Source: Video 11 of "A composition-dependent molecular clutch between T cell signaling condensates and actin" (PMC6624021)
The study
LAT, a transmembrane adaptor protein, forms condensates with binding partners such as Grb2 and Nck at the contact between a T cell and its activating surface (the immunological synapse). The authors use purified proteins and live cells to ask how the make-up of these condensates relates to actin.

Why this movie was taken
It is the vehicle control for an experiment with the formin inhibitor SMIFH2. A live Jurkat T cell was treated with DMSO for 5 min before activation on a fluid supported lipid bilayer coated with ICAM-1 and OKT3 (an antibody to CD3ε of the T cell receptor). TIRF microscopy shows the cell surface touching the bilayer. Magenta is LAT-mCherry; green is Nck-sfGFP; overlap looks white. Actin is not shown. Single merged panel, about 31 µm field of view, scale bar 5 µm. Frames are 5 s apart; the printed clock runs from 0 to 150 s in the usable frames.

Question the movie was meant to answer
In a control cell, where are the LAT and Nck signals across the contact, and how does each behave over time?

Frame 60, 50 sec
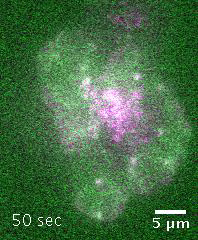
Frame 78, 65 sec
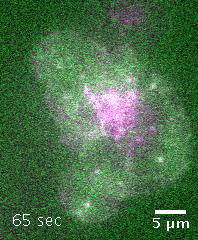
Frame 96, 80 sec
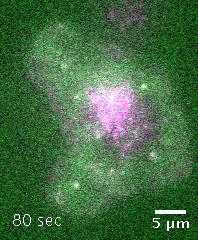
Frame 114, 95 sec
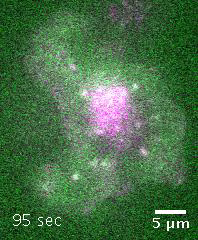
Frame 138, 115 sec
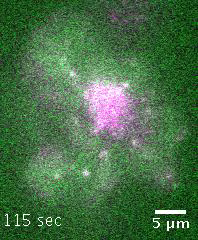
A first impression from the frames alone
One condensate keeps Nck for about 100 s, which argues against a simple age timer. Seen: a punctum at the lower margin at 50 s can be followed in successive 5 s time points to 150 s, and it carries both proteins for most of that time with only brief shifts toward LAT. It is still a few micrometres outside the patch at the end. Other condensates turn LAT-rich or disperse within a few tens of seconds of being noticed. Inference: if Nck left on a fixed clock, this long-lived condensate should be depleted. Its persistence favours a cue met in the inner contact, or continued local phosphorylation. The earlier suggestion that published Nck departure favours a timer is weakened by this track.

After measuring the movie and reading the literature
One signalling droplet keeps Nck for 100 seconds
In one control T cell, 1 of 9 long-lived LAT droplets kept about four fifths of its Nck for 100 seconds, which is high for its age but ordinary for its place in the cell, and one droplet cannot decide whether Nck leaves by a clock or by a place.

The deciding test cannot be run on this movie. In 18 tracks from this one cell, age and depth are coupled (correlation -0.61), and a within-track regression resolves neither. What follows concerns one condensate in one cell.

The condensate is one object. It appears at the tip of the lower lobe at 45-50 s and is found at every 5 s point to 150 s. An automatic linker gave the same path, and each step is shorter than the gap to the next punctum, the 60-65 s link being weakest. Nck is above noise throughout, 3 to 11 times. Relative to LAT it drops from about 1.0 to 0.8 in 15 s, then stays flat, with dips to 0.62 and 0.37. Compression blends the colours, so the true plateau may be lower, though Nck-poor puncta remain visible. Bleaching is similar in both channels.

Is it unusual? For its age, yes: 0.81, the highest of 9 tracks past 50 s, the rest at 0.52-0.75. For its radius, no: sixth of 15. The first reader's claim that others go within a few tens of seconds is too strong; several last over a minute.

The track therefore argues against one fixed, shared clock, and being ordinary for its place gives the first reader's spatial reading some support. It does not establish it. At the same radius, condensates range from 0.52 to 1.05, and the five other old ones are lower than this one, so radius alone does not set the ratio here. A variable clock or fresh recruitment survives one exception. Local phosphorylation, formin activity and actin are untested; none is shown in the movie.

The paper asked this first, with more data. It concludes that position instructs more than time, notes that the two are coupled, and adds the formin inhibitor as support. It discards non-radial condensates, which is where a proper test lies. Yi et al. 2019 saw early Nck loss from clusters on immobile antibody, which keeps time in play. Video 8 gives one partial parallel, about 60-70 s.

Verdict: a sound observation, an inference stronger than one track allows, and a question the paper already treats. What is left is a single example, and a reason to re-analyse stalled condensates in the raw two-channel data with actin.

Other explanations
1. A cue met in the inner contact (first reader; the paper's model). For: the ratio is ordinary for its radius (6th of 15); slow inward drift from 90 to 130 s (0.67 to 0.63) with a flat ratio; still 4.3 um outside the patch at the end. Against: in the same radius band it is above all 5 other old condensates, and it sits above the paper's DMSO median at that radius, about 0.7 at 0.65 and 0.5 at 0.55 (my reading of Fig 6A; masks and scaling differ, so a weak comparison). About 30%.
2. Timer with variable loss, or resupply. For: over the 18 tracks Nck/LAT falls with age, 0.92 to about 0.65 after 70 s; lower in old condensates at matched radius; the track's own slope allows -0.42 per 100 s. Against: flat from 65 s. About 12%.
3. Several puncta replacing one another between frames. Against: steps always shorter than the gap to the next punctum. Under 4%.
4. Retention made by video compression. A likely modest bias; about 4% as the full cause.

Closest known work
Nearest: PMC6624021 (opened), the source: same cells, proteins and question; 43 DMSO condensates from 11 cells; concludes position over time, with the coupling caveat. It shows no single long-lived Nck-rich condensate and drops non-radial tracks.
PMC6336795, Yi et al 2019 (opened in part): on coverslip-bound anti-CD3, NCK, SLP-76 and VAV1 leave microclusters faster than Grb2 and PLCg1. Cited by the source for a time effect with immobilised condensates; no position test.
Barda-Saad et al 2005: cited for the same point; not opened.
PMC12936205 (search opening only): outward-moving microclusters, not Nck content.
Left as new: only one example track, and the hint that ratio at matched radius varies between condensates in this cell.

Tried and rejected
My own first reading, that the track is as awkward for place as for time, was weakened: with the same measure in the same movie it is 6th of 15 for its radius. The same-lobe neighbour I had used as contrast (about 0.6 by 20-40 s) is the lowest of those 15, so it was an extreme choice. Punctum replacement rejected. Repeated frames removed. Compression: a bias, not a full cause; H.264 tests reached noise correlation 0.82 only, JPEG gave 0.76 and above, around the observed 0.90. Bleaching excluded by the paper's plot. Age-radius regression: inconclusive. Video 8 long tracks: 1 of 3 usable.

